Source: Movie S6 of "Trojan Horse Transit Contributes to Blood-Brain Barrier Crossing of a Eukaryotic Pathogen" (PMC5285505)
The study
The authors use cultured models of the human blood-brain barrier to study how the fungal pathogen Cryptococcus neoformans, either free or carried inside human phagocytes, interacts with brain endothelial cells and might cross them.

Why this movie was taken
It is part of the live-cell imaging of fungi and fungus-loaded phagocytes placed on a monolayer of human brain microvascular endothelial cells (line hCMEC/D3), grown on a soft collagen-coated polyacrylamide gel. This one follows free fungus (outside a phagocyte) and the endothelial cells. Single panel: transmitted light (DIC) merged with fluorescence. Red marks the fungi (strain KN99α, expressing mCherry); green marks phagocytes labelled with the dye DFFDA. The phagocytes are probably human THP-1 macrophages, but this is not stated for this movie. The endothelial cells carry no fluorescent label. One image per minute, at 37°C and 5% CO2; the printed clock runs from 00:00 to 04:46 (hours:minutes). No scale bar is given.

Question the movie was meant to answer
How do a free fungal cell and the endothelial cells behave towards each other over time, and what happens to the fungus?

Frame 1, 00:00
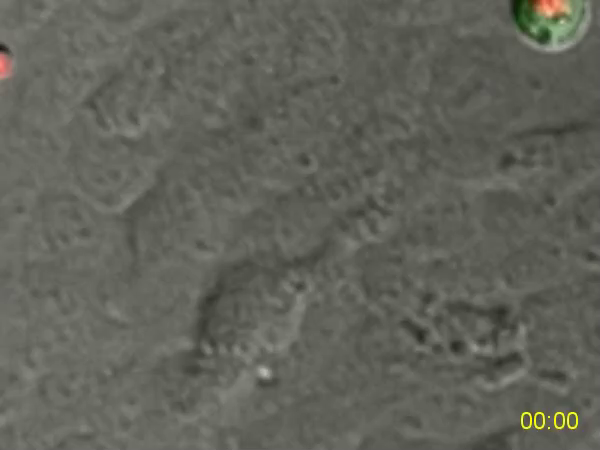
The system is a culture model of the blood-brain barrier: hCMEC/D3 endothelial cells spread as a thin sheet on a soft collagen-coated gel. In brain capillaries such cells seal against each other with tight and adherens junctions and take up little by endocytosis, so a blood-borne microbe has to pass through a cell, slip between cells or ride inside a migrating phagocyte. *Cryptococcus* is a non-motile, encapsulated budding yeast. If a free yeast travels, fluid or a host cell must carry it, and the endothelial membrane and actin would have to do the work of any engulfment. The experiment asks whether these cells respond to a free yeast, and what becomes of it.

At the start, the sheet looks flat and largely continuous, with faint ridges where neighbours probably meet and one thicker cell body near the centre. An mCherry-positive yeast lies at the edge of the field with no DFFDA signal around it, so it appears free; whether it is attached, or above or inside an endothelial cell, cannot be told. On the opposite side, a rounded, DFFDA-labelled phagocyte overlaps mCherry signal, consistent with ingested fungus. Its round outline suggests that it has not yet spread on the endothelium.

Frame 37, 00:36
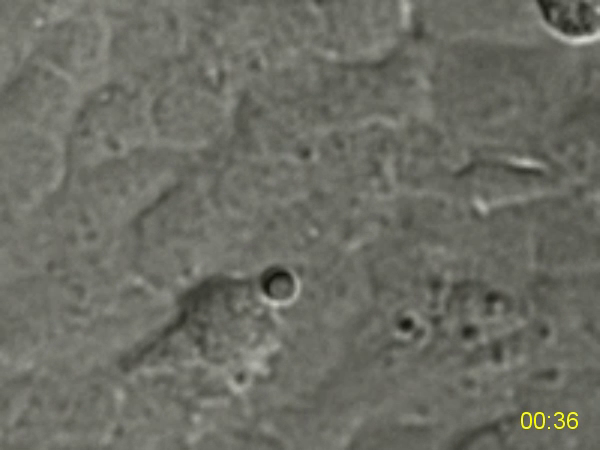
The free yeast goes from being carried loosely over the sheet to staying beside one endothelial cell, the thicker one near the centre. Its mCherry lets it be followed from the field's edge every minute to 00:05, at a steady rate of about 1.7 yeast diameters per minute, and it reaches this cell's margin at 00:06. Since yeast cannot crawl, that steady, fast travel suggests fluid drift or rolling. Contact stops it abruptly: it then needs about ten minutes to pass along the margin, and lies near the end of the cell's tapering process by 00:16–00:18.

The process then shortens, and between 00:18 and 00:36 the yeast reverses and moves slowly back to the cell body, as the cell extends a tail on its opposite side. This matched movement suggests adhesion, with endothelial actomyosin pulling the yeast along, though chance contact remains possible. The yeast keeps a crisp outline, and engulfment cannot be judged.

The phagocyte remains round. Its mCherry and DFFDA signals vanish together with the yeast's after 00:05, so fluorescence was probably not captured here, rather than the fungi dying.

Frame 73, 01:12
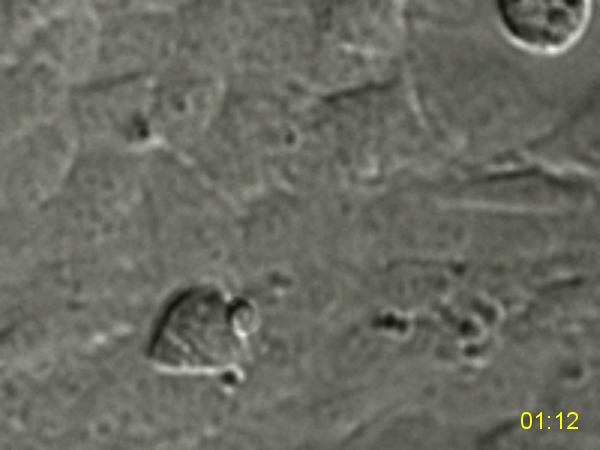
The thicker endothelial cell contracts and draws the yeast against its side, a first hint that it may be taking the fungus in. From 00:36 it pulls in its tail and rounds into a steep-sided dome, as expected if actomyosin contraction outpaces its adhesion to the soft gel. The dome is clear by about 00:54, but a shrinking remnant of the tail persists until about 01:09. The yeast slides from the cell's corner onto its flank by 00:48, then moves inward by somewhat more than its own diameter, faster than the retreating margin.

The yeast keeps a crisp outline and pale rim until 01:09, then changes within a minute: by 01:10 it sits in a notch in the cell edge, its rim partly lost. Sustained contact through this reshaping strengthens the case for adhesion. Actin-driven membrane may be wrapping the yeast, but it could instead be slipping over or under the edge to another height, so internalization is unproven. The contraction could also be stress or detachment unrelated to the fungus.

The phagocyte remains round and unspread.

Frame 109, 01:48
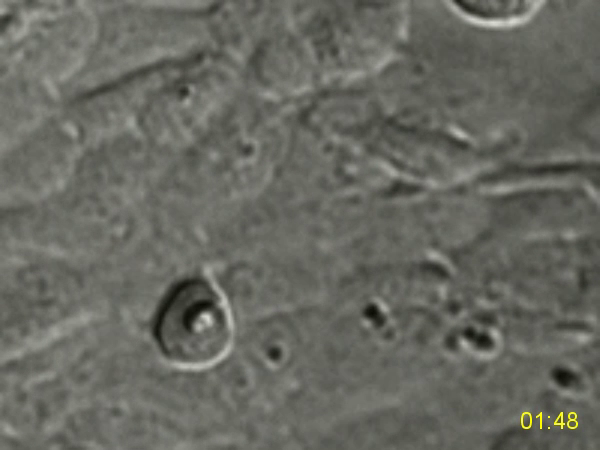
The yeast passes within the rounded cell's outline, crosses it, briefly emerges on the far side and is drawn back, the strongest hint of uptake so far. At 01:18–01:20 the host's flank closes into an unbroken line behind it, as membrane would if it sealed over the yeast. Until about 01:33 it lies inside the host's outline, without the pale rim it had as a free cell. At 01:36 it protrudes beyond the opposite margin, still touching. The rim does not return there, so the yeast may be raised above the sheet or still covered by host membrane. From 01:38 it is drawn back over the edge, and by 01:48 it is past the middle of the cell.

Engulfment, brief extrusion and re-entry would explain this sequence. Cortical actin flow could also carry an attached yeast over the dome and back, and its altered look could come from height alone. A single DIC plane cannot separate these, so uptake is plausible but not shown.

The host cell rounds further, keeping one thin attachment point. Its endothelial identity rests mainly on its lack of DFFDA signal. Neighbouring endothelial margins shift, but the sheet shows no clear gap, and the phagocyte stays round as it moves towards the field's edge.

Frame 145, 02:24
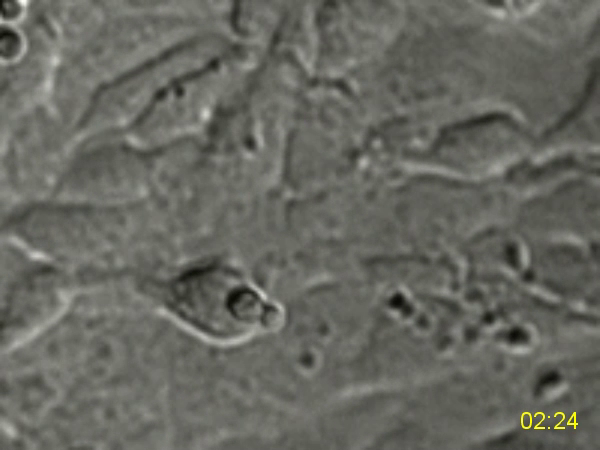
The yeast has probably begun to bud while held by the host cell, which would mean it is alive and growing. From about 01:50 a small projection stays attached to it, at first barely a point reaching past the host's margin while the yeast itself lies within the host's outline. By 02:24 it is a rounded knob, perhaps half the mother's width, joined at a narrow neck. The projection swings around the yeast between 02:00 and 02:12, from one side of the host's margin to another, as a bud would if the yeast were turning. A host membrane bleb or retraction fibre caught at the contact remains possible, and separation of a daughter would help settle it.

The yeast now keeps to one end of the host, without the earlier crossings. It is held more steadily, but still above or inside. Meanwhile the host turns angular, then elongates, and a tapering process extends toward a neighbouring endothelial cell by 02:24. This renewed spreading argues that its rounding was not the start of death or detachment.

Two round, yeast-like bodies enter at the field's edge by 02:18, but without mCherry signal their identity is unconfirmed.

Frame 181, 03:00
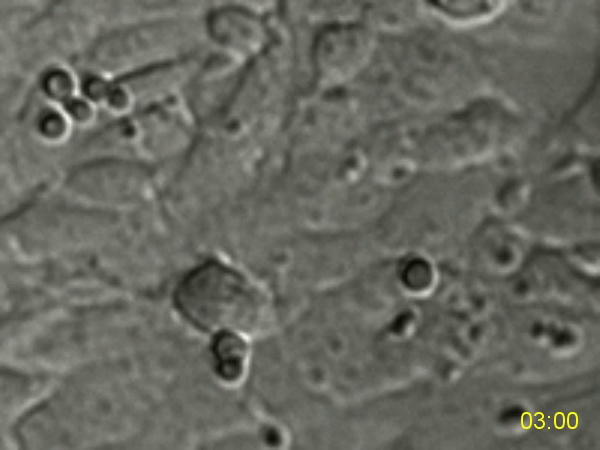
The fungus held by the host cell is a living, budding *Cryptococcus*. At 02:36 mCherry fills both the yeast and its knob, which rules out the membrane bleb I had left open, and the bud enlarges towards its mother's size without visibly separating. mCherry's return also supports missed fluorescence, not death, as the reason for its earlier loss.

The pair moves out past the host's margin by 02:30–02:36, overlaps it again from about 02:50, then swings to another flank by 02:56, protruding yet still in contact. Such pivoting fits attachment to a moving cortex, or a thin membrane pocket, better than settled deep uptake. The host draws in its process and becomes compact again, so the respreading at 02:24 was not sustained.

Other mCherry-positive yeasts drift in. One large single yeast lingers near the field's edge, touches a cluster arriving behind it, then leaves the cluster at 02:52 and travels across the sheet past the host by 03:00. Since yeast cannot crawl, fluid probably carries it. Lingering on endothelium, or touching other yeasts, evidently need not produce lasting capture, although the cluster itself stays behind.

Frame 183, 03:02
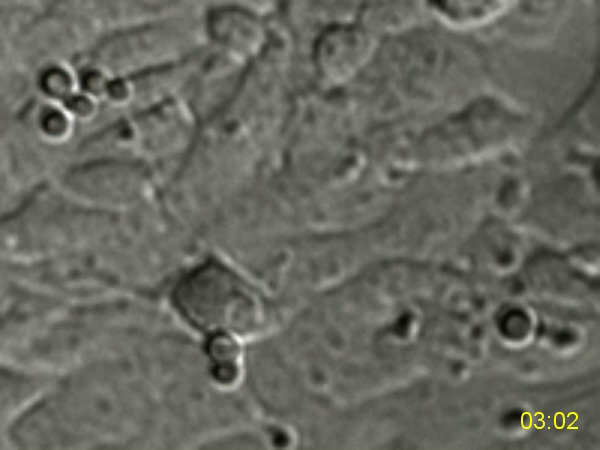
Fluid is probably carrying a free yeast across the endothelium, while the budding yeast stays with its host cell. The single yeast covers nearly two of its own diameters each minute in one general direction, passing over endothelial cells without slowing. That suggests it rolls or drifts over the sheet and has not adhered. The neighbouring cluster barely moves, so it may have settled or stuck.

At 03:01 mCherry marks all five yeasts of the cluster as well as the single one, confirming that they are fungi, and none has DFFDA signal around it. The phagocyte at the field's edge carries DFFDA at that moment but the host does not, which strengthens the case that the host is endothelial.

Mother and bud remain joined, with the mother against the host's margin and the bud pointing outward, so the pair is retained but not fully enclosed. A rounded contour without mCherry sharpens inside the host near the contact by 03:02. It could be a membrane bulge or a vacuole, and does not show uptake.

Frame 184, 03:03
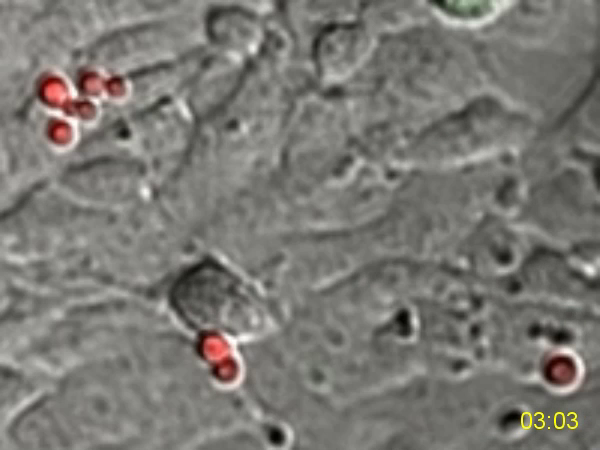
The free yeast keeps travelling while the budding pair stays with its host, so one sheet of endothelium can hold some yeasts and let others pass. In one minute the single yeast moves about one and a half to two of its diameters. It passes dark granular spots on the sheet without stopping, as expected for fluid-driven rolling. The cluster, which does not touch the host, shifts by only a fraction of a yeast diameter, so staying in place is not unique to the host's contact.

The mother yeast shifts slightly along the host's margin while its bud stays nearly in place, so the pair tilts but remains joined and outside most of the cell body. The host's margin draws out to a blunt point beside the contact. The rounded contour inside the host is still there, with bright granules at its rim, so a nucleus or vacuole is as likely as a membrane bulge.

The cluster stays together perhaps through capsule contact or unseparated daughters. A small mCherry-positive body now shows between two of its members, possibly a bud, so my count of five may be one short.

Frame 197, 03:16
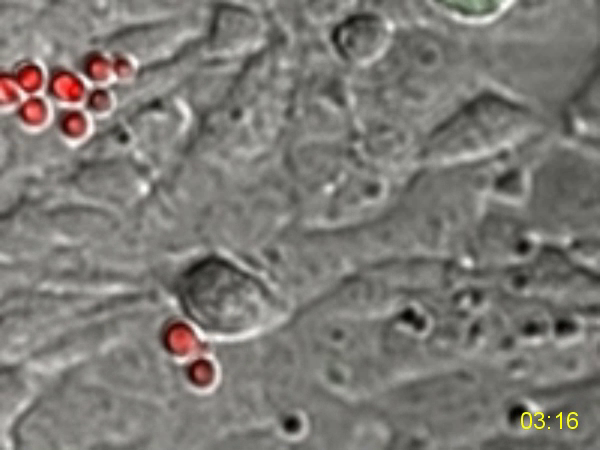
The budding yeast is coming out from the host cell instead of going deeper. By 03:16 the mother lies almost wholly outside the host, barely overlapping its margin. Her centre and the bud's have moved apart until the two outlines barely touch. Bud growth, daughter separation or a turn of the pair into the focal plane could each explain this. A small bump between mother and bud, visible from about 03:12 and faintly mCherry-positive by 03:16, may be a new bud. The host remains angular, first blunt and then drawn out again on the side away from the mother. The rounded area inside it is again distinct by 03:15–03:16, which fits a nucleus or vacuole better than a transient membrane bulge. Contact now looks like surface adhesion.

The single yeast slows abruptly after 03:03, lingers until about 03:10, then leaves the field by 03:16. My reading of steady drift was too simple: flow may have dropped, or it adhered weakly.

Three more mCherry-positive yeasts arrive from about 03:05 and settle beside the cluster. Another apparently endothelial cell withdraws its tail and rounds up without visible fungal contact, so the host's own rounding need not be a response to yeast.

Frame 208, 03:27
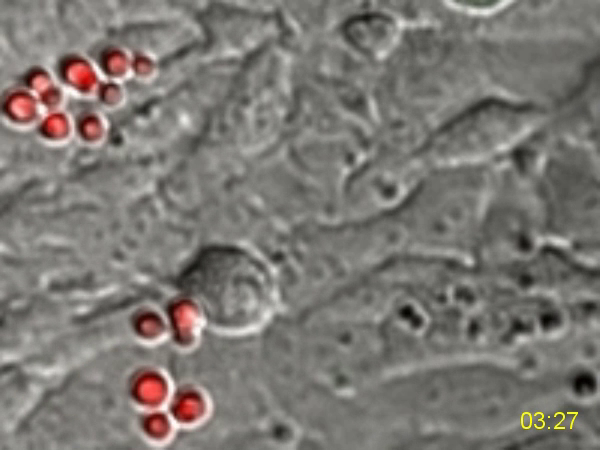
The budding yeast completes one division and is well into the next while still in contact with the host. The faint bump of 03:16 is a real second bud: it stays on the mother near the old neck and enlarges, with mCherry filling it by 03:25. The first daughter swings by roughly 75 degrees around the mother between 03:23 and 03:27. Their centres stay about 1.2 mother diameters apart throughout, so she remains touching or nearly so. A rigid bud neck would not allow such a swing, so cytokinesis is probably finished and a flexible contact, perhaps capsule, keeps her there. The second bud appeared about 80 minutes after the first, so contact is evidently not stopping growth.

The mother stays at the host while her daughter moves around her, suggesting that the mother's own surface makes the bond. By 03:27 she overlaps the host's margin again, so the emergence I described did not continue, and she could lie above, beneath or in a shallow pocket. The host rounds into a dome from about 03:22, probably by renewed cortical contraction.

A trio of mCherry-positive yeasts enters by 03:18 and turns as a unit while moving toward the host. It is probably carried by fluid, with its members stuck or unseparated.

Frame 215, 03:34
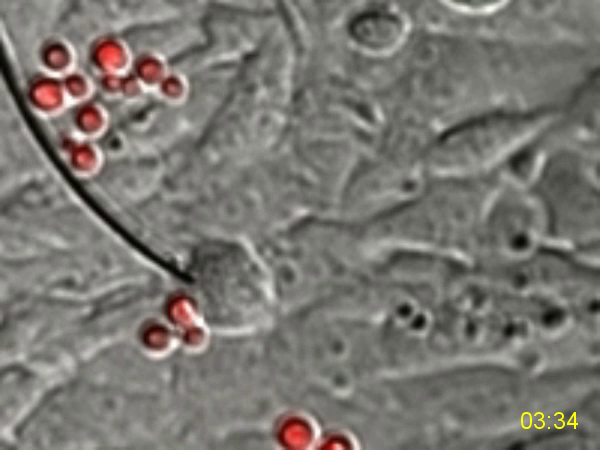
The budding yeast keeps its place on the host while the trio is swept past, so even yeasts arriving close to this cell are not automatically captured. The trio makes its largest jump between 03:29 and 03:30, and by 03:34 it is partly out of the field. The mother still overlaps the host's margin. Her second bud is a distinct round body by 03:34, with the first daughter still nearby; growth and a turn of the pair probably both contribute, and separation is not certain. The host loses its smooth dome and becomes more angular, as if its cortical tension has eased.

A long fibre without mCherry slides in from 03:30 and reaches the host by 03:34, too fast for hyphal growth, so it is probably drifting debris. One cluster yeast is displaced beside it at 03:33, exposing a small bud, and the cluster then shifts, probably from pushing or flow. From 03:28 another cluster yeast also shows a bud, so growth does not require this host.

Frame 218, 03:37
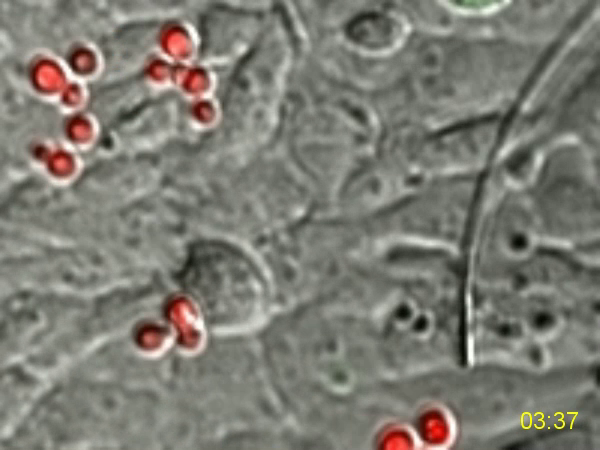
The mother yeast's hold on the host survives an accidental mechanical test, the best evidence so far for real adhesion. The drifting fibre touches or passes close to her at 03:36. She is pushed by about a third of her diameter, her second bud further, and the first daughter by about one full diameter, so the family pivots about the mother's contact with the host. By 03:37 the fibre has been swept far across the sheet, the mother is back in place and the daughter has recoiled most of the way, finishing by 03:38. This suggests an elastic tether, perhaps capsule bound to host membrane backed by cortical actin, although flow or the fibre's passage could have moved them in both directions. The daughter's larger swing and recoil suggest that she hangs from her mother by a looser link.

The host's outer margin rounds into a smooth arc again, so the easing of tension I proposed was brief.

A burst of flow probably carried the fibre, because the trio also jumps along the sheet by 03:36. Part of the yeast cluster swings as a joined unit by 03:37, much less firmly held than the mother.

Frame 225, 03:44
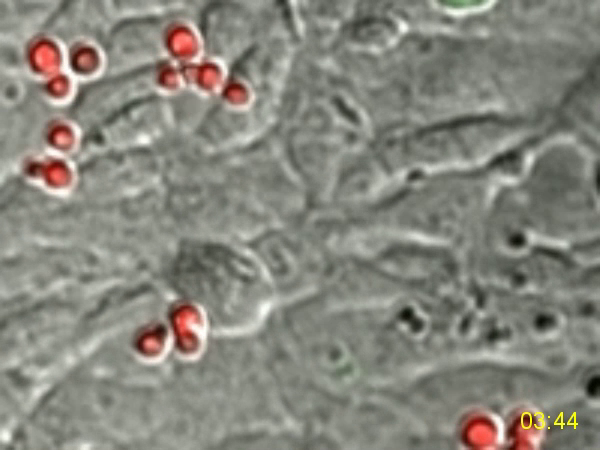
The host cell relaxes from a taut dome while the budding yeast keeps its hold, so the bond does not depend on the host staying rounded. Its smooth, steep outer arc persists to about 03:40, then softens as fine folds appear across the cell body, most clearly by 03:44. This probably reflects falling cortical tension, which leaves slack membrane; real spreading has not followed. The mother shifts little at the margin, with her second bud and first daughter beside her. A small dark bump on the daughter, facing the mother, may be her own first bud, but it is too faint to be sure.

The trio creeps only about two yeast diameters in seven minutes, far slower than its earlier jumps, so flow has probably weakened after carrying the fibre out of view. The clusters loosen: one splits into two groups, and in the other an end yeast swings outward while touching its neighbour, especially after 03:43. Capsule contact or incomplete separation could make such a flexible link.

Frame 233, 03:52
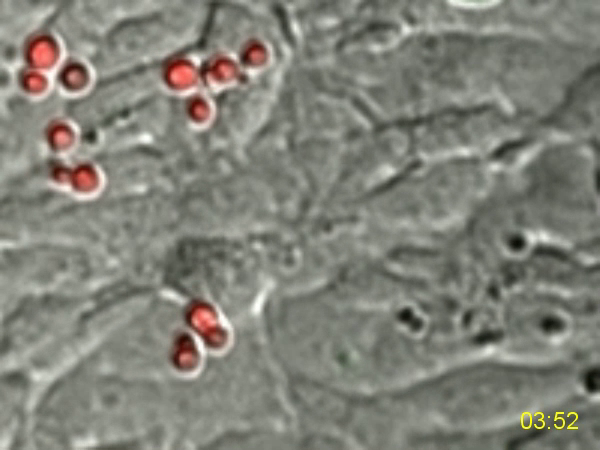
The host cell flattens and is probably respreading, so the loss of tension seen at 03:44 now leads to a real shape change. Its steep outer arc breaks up from about 03:47 and is nearly gone by 03:52, leaving a low granular cell body with a bright corner. A thin edge runs from that corner across the sheet, perhaps a new lamella or a neighbour's border. Collapse of a damaged cell could look similar; continued edge movement would favour spreading.

The mother yeast shifts with this remodelling by about half a diameter while keeping her second bud, and the first daughter swings beneath her. They stay sharply outlined, with no sign of uptake. The daughter's dark bump now shows faint mCherry, supporting a bud of her own.

Between 03:45 and 03:47 one cluster turns as a unit by roughly 50 degrees, so its yeasts are linked to each other more firmly than to the endothelium. The trio leaves the field by 03:49, so it was never captured.

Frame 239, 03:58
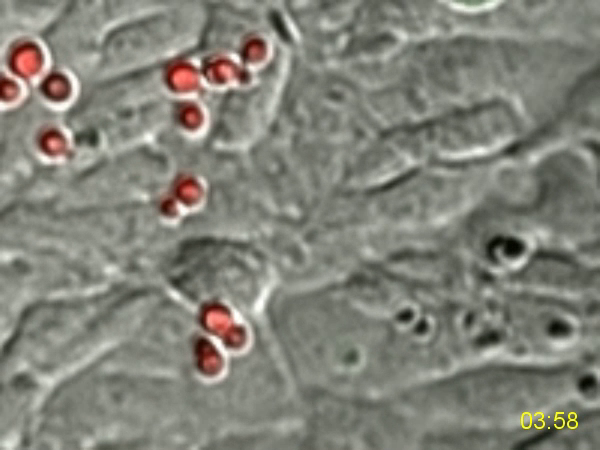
A second budding yeast now breaks away from its cluster and drifts toward the host, which shows that some of these fungi are only weakly held, although the other cluster members stay where they are. The mother and attached bud move about one and a half yeast diameters between 03:53 and 03:54. They then slow and pivot, stopping short of the host by 03:58, probably by fluid-driven rolling followed by weak sticking or falling flow. In the same minute the first daughter on the host shifts only about half a diameter, and its mother and second bud move less. All three keep their contact, consistent with a firmer but flexible bond.

The host's far margin sharpens into a curved, folded edge by 03:57–03:58, so it stays compact and my reading of respreading at 03:52 was premature; renewed cortical tension is likely. The held yeasts show no sign of engulfment.

The yeast left behind by the departing pair shows a tiny mCherry-positive bump by 03:57, probably a new bud, again without host contact.

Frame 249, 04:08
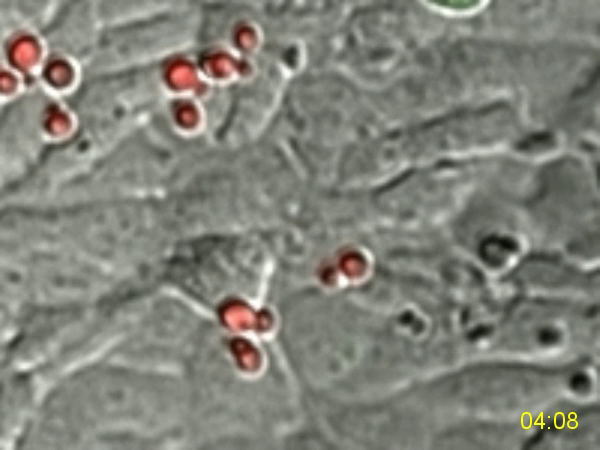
The budding pair from the cluster runs right along the host's far margin and is not captured, so touching or nearly touching this cell is not enough to hold a free yeast. It skirts the margin by 04:00, passes the host's corner at 04:01, then slows and barely moves over a neighbouring endothelial cell from 04:05 to 04:08. The halt at 03:58 was therefore only a pause, as expected for rolling with weak, brief sticking or intermittent flow.

The mother yeast on the host shifts by over half her diameter, with her second bud and first daughter moving too. The host narrows to a wedge with its tip at the mother, and one straight edge lengthens as she moves, so host cortex and yeast appear mechanically linked. Which one pulls is unclear. All three outlines stay sharp, with no sign of engulfment.

Another large cluster yeast gains a small mCherry-positive bump, probably a new bud, so fungal growth continues away from the host.

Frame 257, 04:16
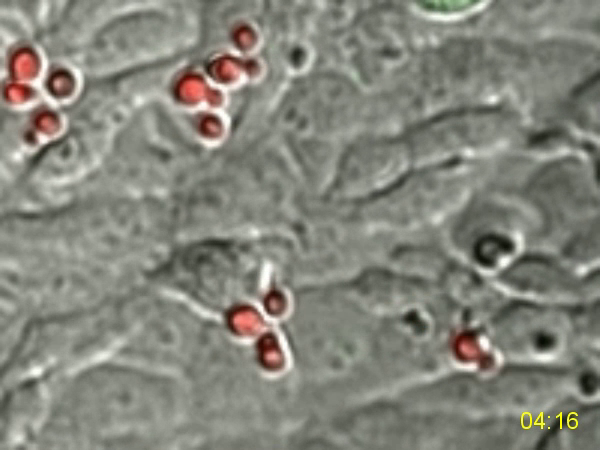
The budding pair that skirted the host rolls away across neighbouring endothelium, so its halt at 04:05–04:08 was another pause and not capture. It turns almost halfway round while advancing by 04:11, lingers beside a dark body until 04:13, then moves on by 04:16. Tumbling with stops fits intermittent flow and weak sticking.

The mother yeast barely shifts on the host, while her second bud swings toward the host's straight edge and her first daughter swings outward, mostly between 04:11 and 04:13. The second bud now stands clear as a round body, so it may have separated, though a turn into view could look similar. All three stay sharply outlined at the margin, with no sign of uptake. The host's opposite end draws out slightly, suggesting a modest extension.

In the clusters, one yeast turns with its bud, and another's bud becomes more distinct, probably by growth. An endothelial margin beside them thickens into a folded outline by 04:15, perhaps by ruffling or retraction; a response to the fungus is unproven.

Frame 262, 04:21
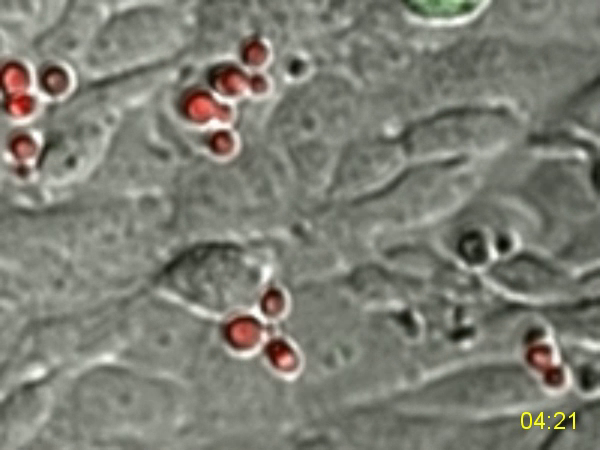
The host cell tightens again while keeping its fungal family at the margin. Its far side rises into a smooth, steep arc from about 04:19, and the drawn-out opposite end pulls in slightly. Renewed cortical contraction is likely, so the extension at 04:16 was not sustained. The mother moves about a third of her diameter, her first daughter swings outward, and the second bud stays in place. A small body now shows between mother and daughter. It could be the mother's third bud or the daughter's own; separation would help decide. All the outlines remain sharp, with no sign of uptake.

The pair that skirted the host tumbles about two diameters farther, pivoting around its bud's direction, and ends beside a dark body without mCherry; it may have stuck there or pushed it along.

One cluster slides as a unit until 04:18, then partly springs back, so it too may have a weak elastic hold. In the other, a budding yeast drifts away from one neighbour and turns. Host adhesion therefore looks stronger or longer-lasting, but not unique.

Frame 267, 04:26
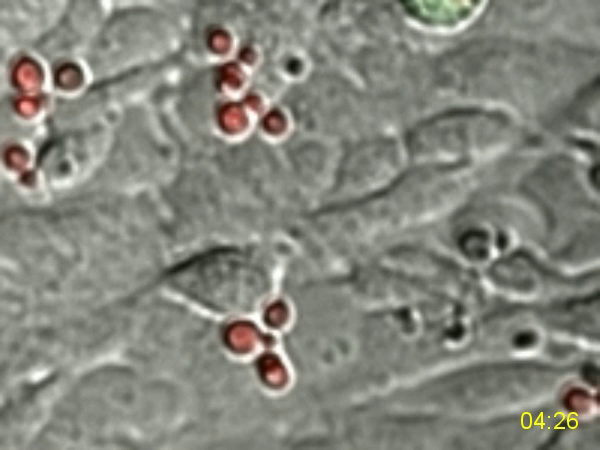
A pulse of fluid flow probably strikes the sheet between 04:23 and 04:24, and the fungi respond according to how firmly they are held. In that minute the large cluster pivots by roughly 55 degrees about its middle yeast and then stays in its new orientation. Its members keep their spacing, so bonds between yeasts remain stiff, while one yeast may be the group's only firm contact with the endothelium. The pair that skirted the host rolls on and is leaving the field by 04:26. It leaves behind the dark body I thought it might have stuck to or pushed, so that was another temporary stop.

The fungal family shifts by less than half a diameter and keeps its place on the host. The host's corner draws out into a bright, narrow edge reaching toward the second bud, perhaps membrane under tension or a retraction fibre. The small body between mother and first daughter now carries clear mCherry, so it is a fungal bud, though its parent remains uncertain. Outlines stay sharp, with no sign of uptake.

